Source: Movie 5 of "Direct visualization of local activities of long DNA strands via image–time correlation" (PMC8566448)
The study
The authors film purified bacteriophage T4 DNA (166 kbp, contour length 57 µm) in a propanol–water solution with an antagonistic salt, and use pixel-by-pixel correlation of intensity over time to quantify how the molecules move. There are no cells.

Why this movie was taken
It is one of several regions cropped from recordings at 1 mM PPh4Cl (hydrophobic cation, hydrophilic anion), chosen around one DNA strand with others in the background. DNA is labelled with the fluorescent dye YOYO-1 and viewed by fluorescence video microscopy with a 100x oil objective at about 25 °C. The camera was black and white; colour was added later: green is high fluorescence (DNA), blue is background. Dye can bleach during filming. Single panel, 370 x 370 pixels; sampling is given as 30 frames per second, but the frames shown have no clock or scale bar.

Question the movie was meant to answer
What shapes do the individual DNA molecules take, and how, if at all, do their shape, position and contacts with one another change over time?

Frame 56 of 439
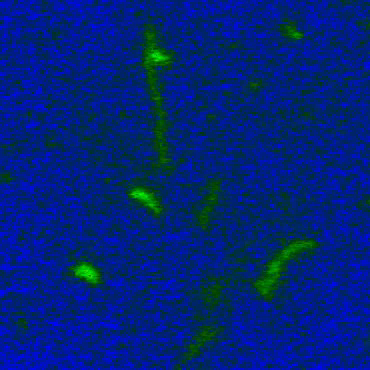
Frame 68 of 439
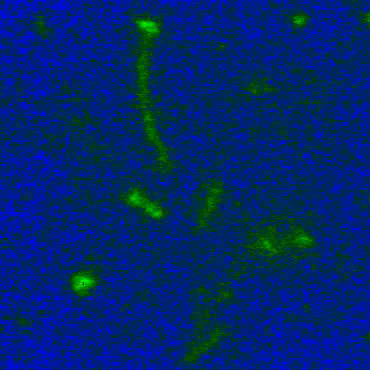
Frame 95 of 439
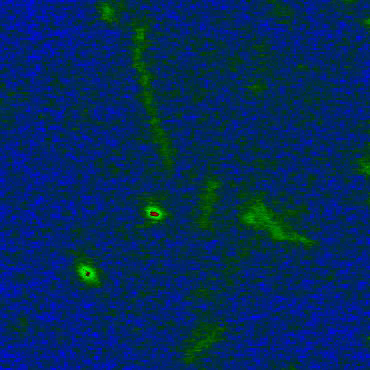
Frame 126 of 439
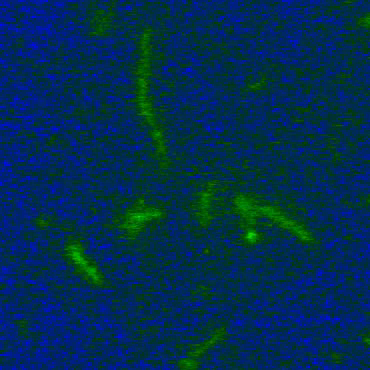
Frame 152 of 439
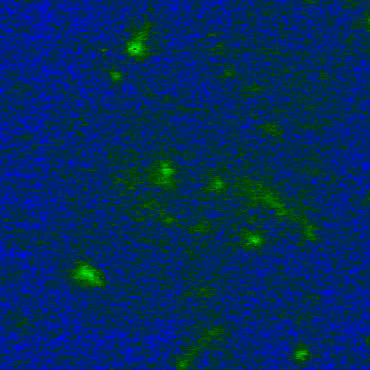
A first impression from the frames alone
A dim immobile spot, missed in the notes, appears to mark where the upper bent rod was held. Seen: at 26 the compacting rod still has a tail reaching this place. By 38 the bright body has moved left, but a weak spot remains. A dim spot recurs in almost the same place in many later views up to 426, while free bodies wander. Inference: the rod was a tethered molecule that broke near its anchor and left a stub, not a free coil from the start. This would add an early parting close in time to the right-hand strand losing its lower hold (after about 29).

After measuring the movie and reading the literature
Dim fixed spot where a DNA body dwelt
A compact DNA molecule stayed close to one point for about a second, then drifted away and exposed a small immobile glowing spot, which may be a torn-off stub or a speck that was already on the glass.

Two tests that breakage needs come first, because neither supports it. The place cannot be read before release, and no thread between body and spot is detected.

Long DNA in this chamber sticks to the glass, stretches, parts and compacts. A dim spot at upper right was proposed to be the stub of one molecule torn from its anchor. The spot is real: it exceeds its local surroundings by more than 5 grey levels in 414 of 414 frames from 26 to 439, averaging 24-33 by period, against 8.9 for the 95th percentile of random places. Its scatter of 1.15 px is uncorrelated noise, so it is a small immobile object rather than a visibly swinging chain. It fades slowly, as dye would.

The body that lay there stayed within 6 px of its mean for 16 frames (8-23), centred 4.3 px from the spot, then left. That is about a second at the 15 frames per second implied by Fig. 9's axis; the paper states 30. None of 12 later windows of this body, nor of 35 windows of a free neighbour, is as confined. Against this, its own smaller early steps make such confinement unremarkable, P=0.33. Transient attachment is therefore an inference from one event, at about 0.65.

I first read a faint bridge at frames 24-26. With the spot's own light removed, the direction towards the spot is no brighter than others, so I withdraw it.

The before-state is unreadable. In frames 4-7 the spot seems to be missing, but four fixed features elsewhere fade to a tenth through defocus. In frames 1-3 the place is about as bright as later, relative to controls, yet a chain crosses there and 28% of chain positions score as high. In frames 8-23 the body covers it. The dye budget balances, but a hidden speck would balance it too.

Breaks do occur here. In this movie two strands part, and in 2 of 3 independent movies opened a stretched strand separates into bodies that remain at its ends; the paper shows such disconnection in Figs 13 and 16. None of these is a compact body leaving a small static speck, which I saw nowhere else in sparse sampling. YOYO-type dyes are known to promote breaks, but light was not varied here, so cause is untested.

Conclusion: spot confirmed; attachment and release probable; torn stub (0.35) less likely than a speck already there (0.6). Ordinary for this system, and unmarked in the paper's figures of this dataset.

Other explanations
1. Pre-existing adsorbed speck or sticky patch, body released intact (leading, 0.6). For: frames 1-3 already have comparable contrast there (0.91, controls 0.85), and it dims in step with fixed controls in frames 4-7 (0.12 against 0.10); no neck. Against: the chain crosses there, and 28% of chain positions match.
2. Free body slowed or wandering by chance over an unrelated speck (0.35; overlaps rival 1). For: P=0.33 with its own steps, and even bodies that look held rarely stay so still: 1 of 115 and 0 of 115 windows at or below 3.5 px (the held status of those two was judged by eye). Against: the change at frame 24 and the free neighbour.
3. Torn stub (0.35). For: strands part and leave end bodies in this movie and in Movies 7 and 2; intercalating dyes promote breaks. Against: no neck, no before-state. The remnants of those strand breaks are mostly larger or mobile.
4. Camera fixed pattern (<0.03): not directly tested for this pixel; slow fading of 6.2k to 4.9k suits dye.
5. Noise or display (<0.01): 414 of 414 frames.

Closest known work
PMC8566448 (source, opened): attachment and disconnection of stretched strands; same sample type, but both halves stay as large end bodies. PMC6868158 (opened): states that dyes such as YOYO-1 cause photo-induced strand breaks, and reports some photo-cleavage of YOYO-stained lambda DNA; differs in DNA, buffer and deliberate tethering. PMC7407297 (abstract only): propanol compacts lambda DNA; no anchoring. Four searches found nothing closer. What is left as new is one unmarked dwell-and-release with a fixed spot at its site.

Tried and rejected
Rejected: (1) 'spot deposited after frame 7' from the template test, because fixed controls vanish in the same frames from defocus. (2) 'Bridge to the spot in frames 24-26' from a check, because it does not survive subtraction of the spot and comparison with other directions. (3) Dye balance as evidence of breakage, since the spot lay inside the body aperture beforehand. (4) Movie 6 as a second view. (5) The peak search in frames 1-3 finds a bead at the spot only in frame 3, too little to prove prior presence. (6) The automatic 'frag' track in a check jumped to the main body and was dropped. (7) My earlier count of 8 isolated features was replaced by 19 features in a computed chance test. Not tested: the first reader's link to the right-hand strand losing its lower hold.

